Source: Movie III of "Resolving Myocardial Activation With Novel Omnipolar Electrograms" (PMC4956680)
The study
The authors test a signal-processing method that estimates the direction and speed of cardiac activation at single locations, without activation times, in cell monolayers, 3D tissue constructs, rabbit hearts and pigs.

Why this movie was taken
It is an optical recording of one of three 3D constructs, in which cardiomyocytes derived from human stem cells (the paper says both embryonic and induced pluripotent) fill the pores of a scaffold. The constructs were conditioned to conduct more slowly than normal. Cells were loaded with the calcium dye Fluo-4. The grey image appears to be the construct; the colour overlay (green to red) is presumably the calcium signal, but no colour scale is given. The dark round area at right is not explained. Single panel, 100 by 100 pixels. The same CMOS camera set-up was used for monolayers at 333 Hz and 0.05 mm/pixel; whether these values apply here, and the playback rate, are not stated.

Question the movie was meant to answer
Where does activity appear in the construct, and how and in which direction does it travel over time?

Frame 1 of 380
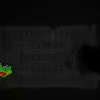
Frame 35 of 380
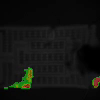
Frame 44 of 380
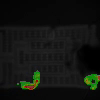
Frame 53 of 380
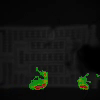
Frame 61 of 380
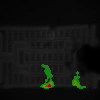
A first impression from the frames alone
Sustained double-loop re-entry with a shared central ascent, already running when the recording starts. Seen: two waves converge along the lower margin, cancel, send a surviving front up the centre, split at the upper margin and descend at both ends. The same order recurs about 180 to 182 frames later (35-71 with 222-251, 111 with 291-293, 142 with 322, 171 with 352). The patch in frame 1 matches the returning wave at 179-181, so the first visible site is probably a phase of an ongoing circuit and not an origin. Details differ between circuits, so this is not a replayed clip. Inference: figure-of-eight re-entry in a 3D scaffold of human stem-cell-derived cardiomyocytes. The background does not mention it.

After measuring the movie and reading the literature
Two opposite circulating waves share one central path
In one patch of lab-grown human heart tissue, a calcium wave circles at the left while a mirror-image wave comes round from the right, and both climb the middle together about every 182 frames; the paper's own video legend already describes two counter-rotating rotors.

The right-hand loop, half of the claimed figure-of-eight, is not seen to close. In one construct and one movie of 2.09 circuits, right-hand activity stops at frame 175 and restarts at the lower right edge at 206, with no ancestor in view. Entrainment, raw signals and a wider view are unavailable.

What is seen is clear. Activity never stops. A wave runs down the left end and rightwards along the lower margin while another enters at the lower right and runs left. They meet near x = 62-66, climb the centre, split along the top and descend both ends. Mask overlap is 0.86 at lags 182 and 364, equal to neighbouring frames. The median of 4,841 pixel intervals is 181.8 frames, alike in every region to within a frame. The circuits are not copies, and frame 1 matches frames 183 and 365-366. One detail of the first reading is wrong: the ascent does not survive a collision, since both waves already climb before merging at about frame 72.

The left circuit is re-entry on the evidence of the movie alone. With everything right of x = 50 erased, activity still forms one connected chain from the first frame to the last, and a closed path inside the field carries one counter-clockwise turn of phase. Smaller paths gave no turn, because the core is a line of block rather than a point. Outside input at the right is therefore not needed to link successive left circuits.

For the right circuit the evidence is indirect. The wave enters on time in 2 of 2 cycles, and the hidden stretch, about 30 pixels in 31 frames, fits speeds measured on the lower and side limbs (0.80-1.05 px/frame). The opposite phase turn relies on bridging that gap. A passive return, or less likely an off-frame source, remains open for this side.

The authors already report it. The supplement legend names two counter-rotating rotors, spontaneously present, and identifies the dark area as a pacing-electrode shadow. The main text describes the left counter-clockwise rotor. Figure 3 plots flow from both sides, and Figure 11 a strong left core with weak opposite patches at the right. None of the five other movies shows a construct. Paired loops, one sometimes near-complete, are described in simulated ventricular tachycardia. The observation is real and the interpretation agrees with the authors' own; only measurement details are added.

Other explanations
1) The left loop drives; the right side is an incomplete or passive return (about 10%). For: only the left loop closes in view and it is self-sustaining without the right; the main text describes one left rotor; Figure 11F has one strong core, with weak opposite-sign patches near the shadow. Against: the legend says two rotors; right entry is on time in 2 of 2 cycles. Equal periods cannot separate driver from follower.
2) Off-frame focus or pacing feeding the right edge (about 3-5%). For: electrode present, entry at the edge with no ancestor in view. Against: legend says spontaneous; same period everywhere. It would not explain the left loop.
3) Replayed clip, under 1%: no duplicates, cycles differ.
4) Threshold or display artefact, about 1%: phases are smooth and directional and agree with the published map.

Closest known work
Nearest: PMC4956680, the source itself (passages, figures, supplement opened): same movie, same counter-rotating pair. Left over: the period in frames, self-sustainment of the left half, and the unseen right closure. These are details, not a new finding.
PMC12575307 (passages opened): simulated ventricular tachycardia held by paired counter-rotating loops, one of which may be near-complete. Same topology; simulated ventricles, not stem-cell tissue.
PMC5715012 (passages opened): 3D human iPS-cell cardiac sheets with meandering spiral re-entry after channel blockers. Similar tissue; drug-induced, imaged by motion, no stable pair in the passages read.
PMC12672457 (not opened): figure-of-eight re-entry and feedback pacing, title and abstract only.

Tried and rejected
Locating point cores by small-loop winding: scattered hits, every one with phase steps of 30 frames or more; two hand-drawn small rectangles gave 0. Deciding the leading loop from period: regional medians differ by under 1 frame over two circuits. Tracing right-loop closure in view: failed, activity stops at 175 and restarts at 206. Frames to time: 182 frames at 333 Hz would be 547 ms, but Figure 3E spans 870 ms, so no period in ms is claimed. Replay: rejected.

